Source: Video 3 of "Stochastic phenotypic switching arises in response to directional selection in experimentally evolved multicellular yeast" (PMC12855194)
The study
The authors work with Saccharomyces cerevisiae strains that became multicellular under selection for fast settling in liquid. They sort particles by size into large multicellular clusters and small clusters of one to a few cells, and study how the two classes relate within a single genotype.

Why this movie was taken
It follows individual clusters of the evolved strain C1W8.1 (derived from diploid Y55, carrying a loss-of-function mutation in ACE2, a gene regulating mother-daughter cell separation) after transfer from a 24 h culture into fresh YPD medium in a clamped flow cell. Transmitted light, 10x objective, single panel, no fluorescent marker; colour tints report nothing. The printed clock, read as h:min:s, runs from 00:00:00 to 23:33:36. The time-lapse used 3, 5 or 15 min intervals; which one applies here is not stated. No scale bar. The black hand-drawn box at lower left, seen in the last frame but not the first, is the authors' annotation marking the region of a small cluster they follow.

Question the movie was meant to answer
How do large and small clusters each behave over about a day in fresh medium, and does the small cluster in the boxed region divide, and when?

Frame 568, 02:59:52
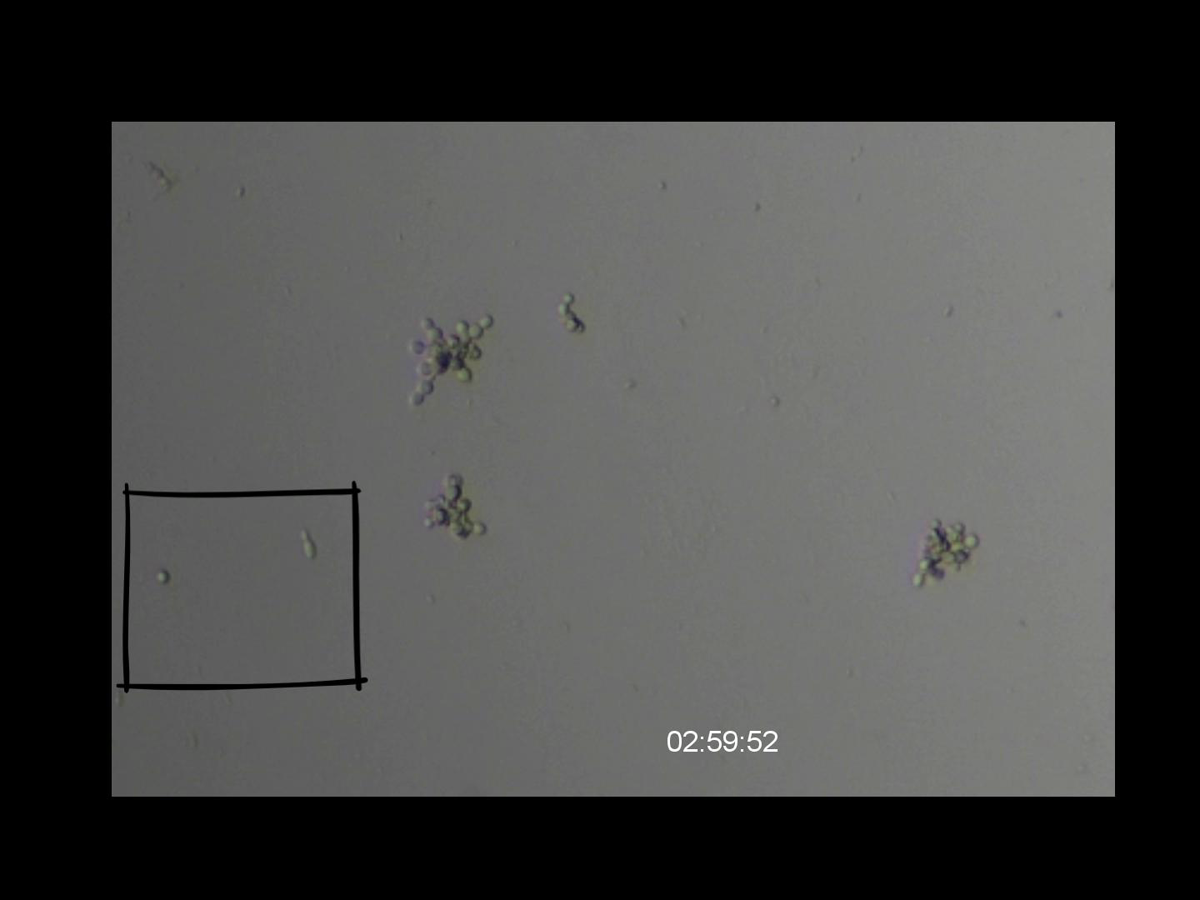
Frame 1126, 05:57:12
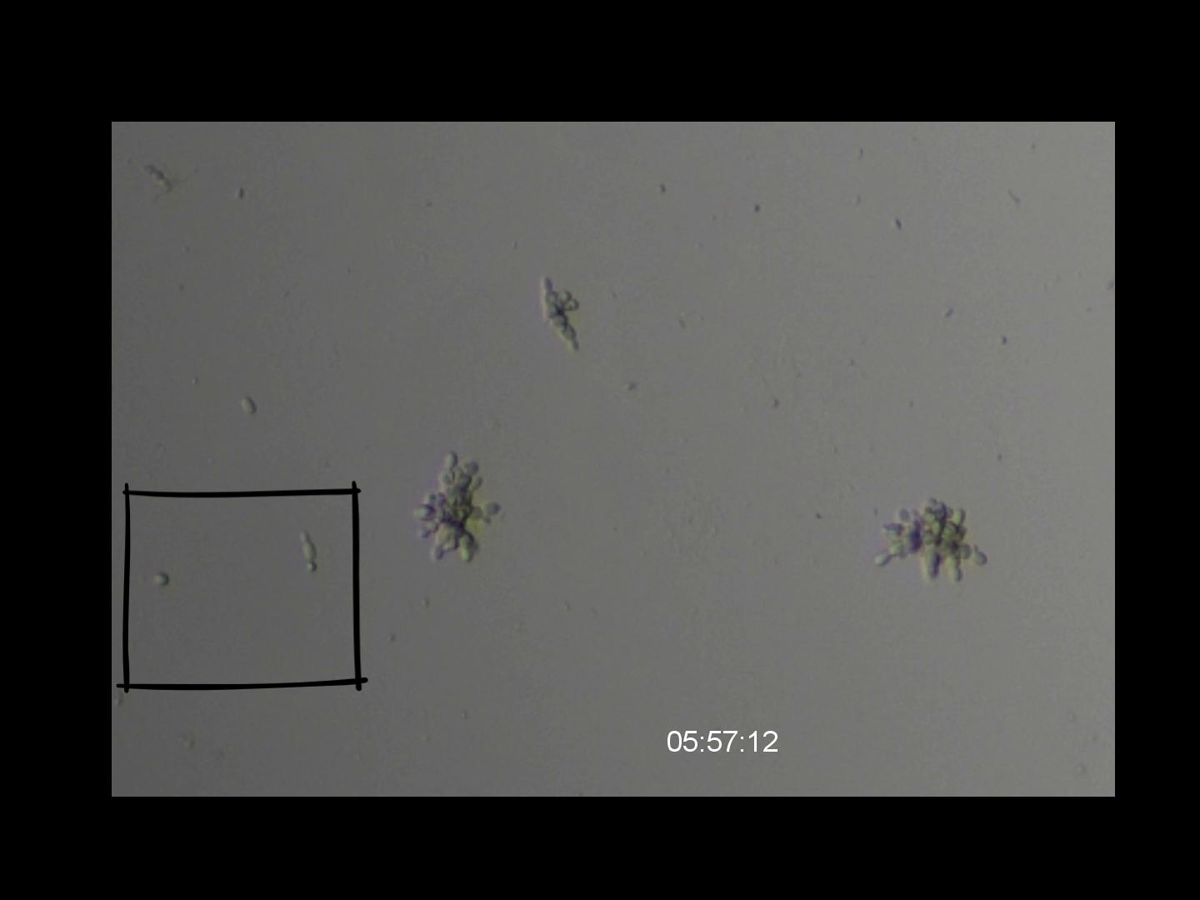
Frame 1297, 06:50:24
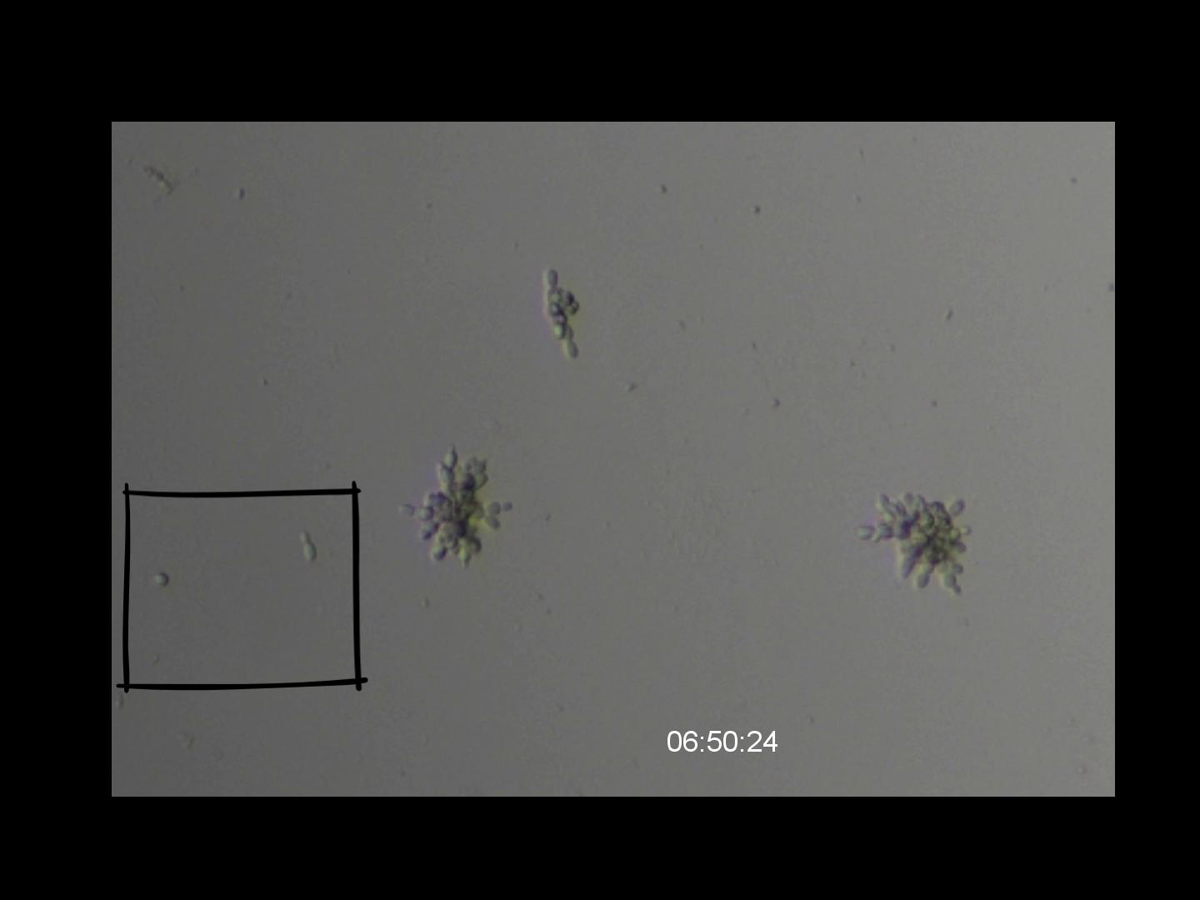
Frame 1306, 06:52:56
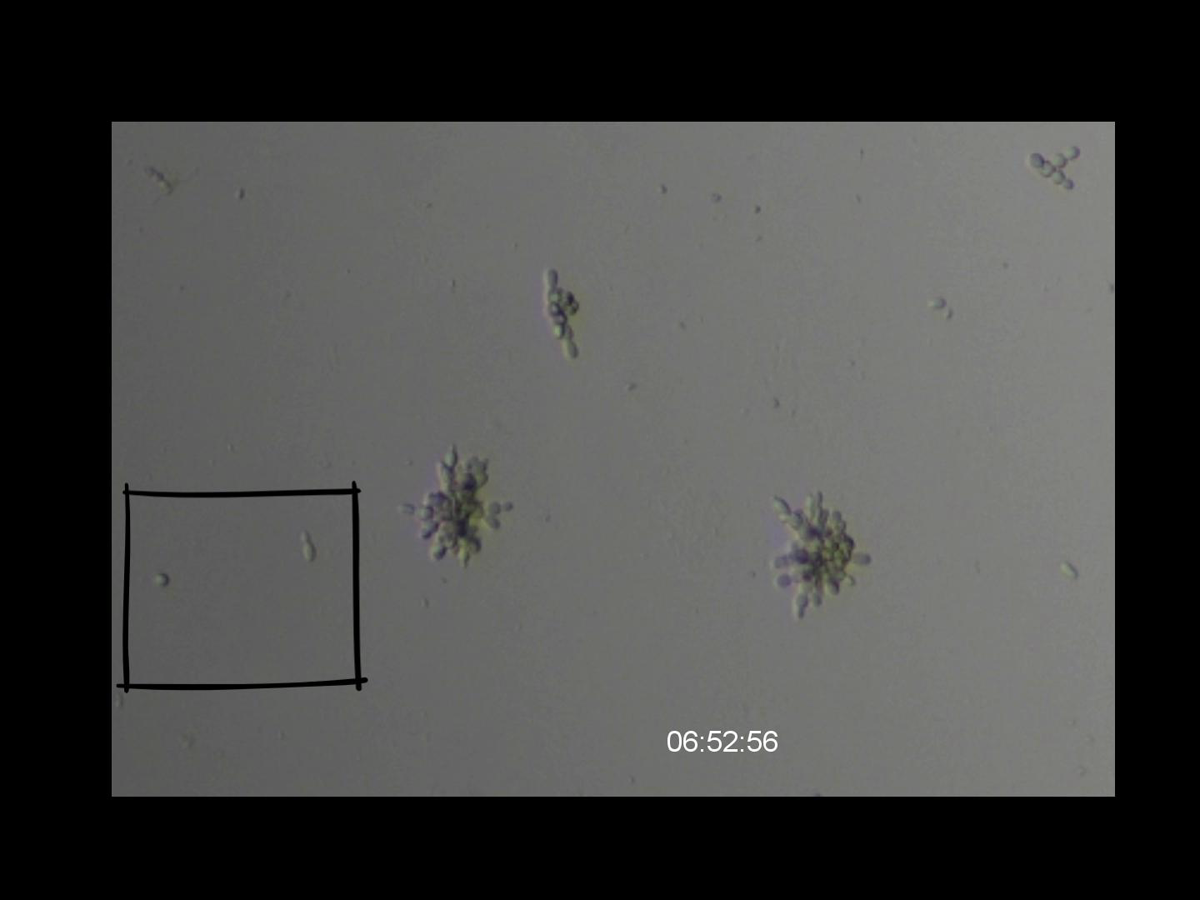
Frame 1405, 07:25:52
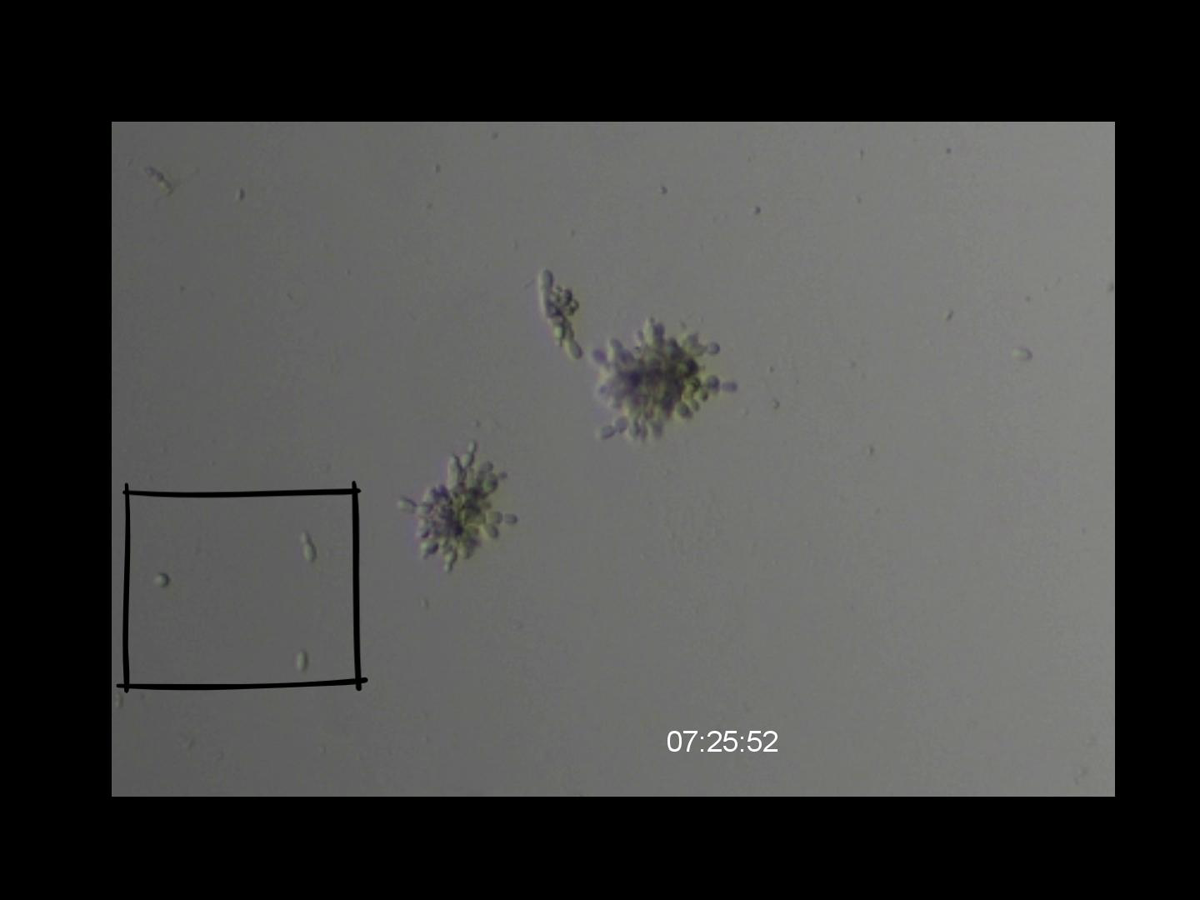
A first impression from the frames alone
Two small clusters of one genotype in one medium have opposite fates: the boxed one stops after about two hours, the shed fragment builds a branched cluster. Seen: the boxed pair holds its length from about 1:50 and the round cell stays single, while the resident enlarges many-fold and the fragment shed at 3:00 reaches about ten cells by 6:00. The boxed arrest begins many hours before the resident plateaus, so exhausted shared medium does not explain it. Inference: being small does not block growth. What differs may be origin: the boxed chain came from a 24 h culture, the fragment from a cluster already growing. The small class may mix fresh propagules with old, damaged or dying pieces. Only one case of each is seen.

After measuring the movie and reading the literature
One small yeast cluster stops, another regrows
In one movie of yeast that grow as clusters, one small chain of cells divided briefly, stopped, and hours later lost its bright look, while one four- or five-cell piece broken from a growing cluster rebuilt a branched cluster in the same chamber.

The evidence is one arrested chain and one regrowing fragment in one movie; no viability test exists, and no other movie covers these hours. Cause is therefore untested.

Yeast without working ACE2 fail to release daughters and grow as branched clusters, yet their cultures also hold bodies of one to a few cells. The authors boxed one to show that small clusters divide for two to three hours in fresh medium and then stop. The first reader noticed another small body doing the opposite.

The contrast is real. The boxed three-cell chain falls apart: a budded round cell leaves at about 0:20, another cell at 0:48, the round cell's bud at 1:24. The remaining cell grows a narrow bud until about 1:50. Then 2 of 2 bodies stop: 0.004±0.005 and 0.002±0.005 per hour from 2 to 7 h. The same measurement gives 0.389±0.013 for the fragment and 0.308±0.004 for the resident from 4 to 7 h. Clusters too are slow before 3 h, so the difference is clear only after that. The fragment's four or five cells are visible inside the upper cluster before the rest moves off.

Later, the boxed pair dims and shrinks at about 8 h, and the round cell at about 11 h. Each is unchanged while the other dims, and some drifting cells nearby stay bright. This resembles death. Against it, the pair's area partly recovers and the round cell's brightness partly returns by 19 h, so tilt or focus contributes and I put death at about 55%.

The reader's interpretation holds in part. Smallness did not block growth in this fragment. Coming from a 24 h culture cannot be the whole difference: 3 of 3 clusters from that culture grew, one of them starting at about six to nine cells. The condition of the particular cells is likelier, but that is inference.

The paper reports the boxed arrest and uses it for a model in which small clusters never yield clusters. Its small class, under 13 um, would hold roughly fifteen ancestor-sized cells, so the fragment is a counterexample to that strict rule. Regrowth of freed cells and breakage into propagules are known in snowflake yeast, and mixed recovery after starvation is known in yeast. What remains is a caution: this movie does not distinguish a quiescent phenotype from failing cells.

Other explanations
(a) Stable quiescent switched state, the paper's reading. For: prompt halt; quiescent-like expression of the small class (paper); partial return of brightness by 19 h. Against: quiescence is normally left on refeeding, and neighbours grew. About 25%.
(b) Local damage from surface, settling or light. For: both bodies stay fixed. Against: resident and fragment also stay put in the same field and grow. About 10%.
(c) Nutrient exhaustion. Against: resident and fragment grow to about 9 h. Under 3%.
(d) Division continued but daughters drifted off. For: three separations before 1:25. Against: after about 1:50 the pair's bud neither grows nor leaves and the round cell has no bud in sampled frames. Under 5% after 2 h. Fates of the departed cells are unknown, so the conclusion covers only the cells that stayed.
(e) The fragment arrived from elsewhere. Against: its cells are in place at frame 561. About 5%.
(f) Focus or tilt explains the brightness loss (not the arrest). For: partial recovery by 19 h. Against: two separate steps, the other body unchanged each time, bright neighbours. About 20%.

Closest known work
Nearest opened: PMC12855194 (source): same arrest, read as a phenotypic state. Left as new: regrowth of a 4-5 cell piece in the same field, and the later brightness loss of the arrested cells.
PMC4309424 (opened, passages): snowflake clusters release multicellular propagules by breakage, and clusters were grown from enzymatically freed single cells within 6 h in YPD. This makes fragment regrowth ordinary; the passages read do not follow arrested pieces.
PMC8754142 (opened, passages): starved yeast contain quiescent and nonquiescent cells that differ in survival and lag on refeeding (population level, not ace2). Same kind of explanation.
PMC8858994 (abstract only): E. coli from stationary phase restart at once, late or never.
PMC9185828 (title and opening only): same laboratory system, ACE2 heterozygosity.

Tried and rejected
Splicing and focus checked: paired images and a refocus near frame 3664 do not explain the contrast in growth; focus may explain part of the brightness change. Nutrient exhaustion rejected by simultaneous growth. An automated brightness census of other free bodies did not separate the boxed cells cleanly: many detections, apparently debris, had peaks near 13, similar to the darkened pair; it neither supports nor excludes death. An earlier run gave no output. A budded drifting cell near the resident at 13-16 h stays bright with no obvious bud growth, so non-growth without darkening also occurs, but the resident had stopped by then. Movies 1 and 2 cannot test early fate.

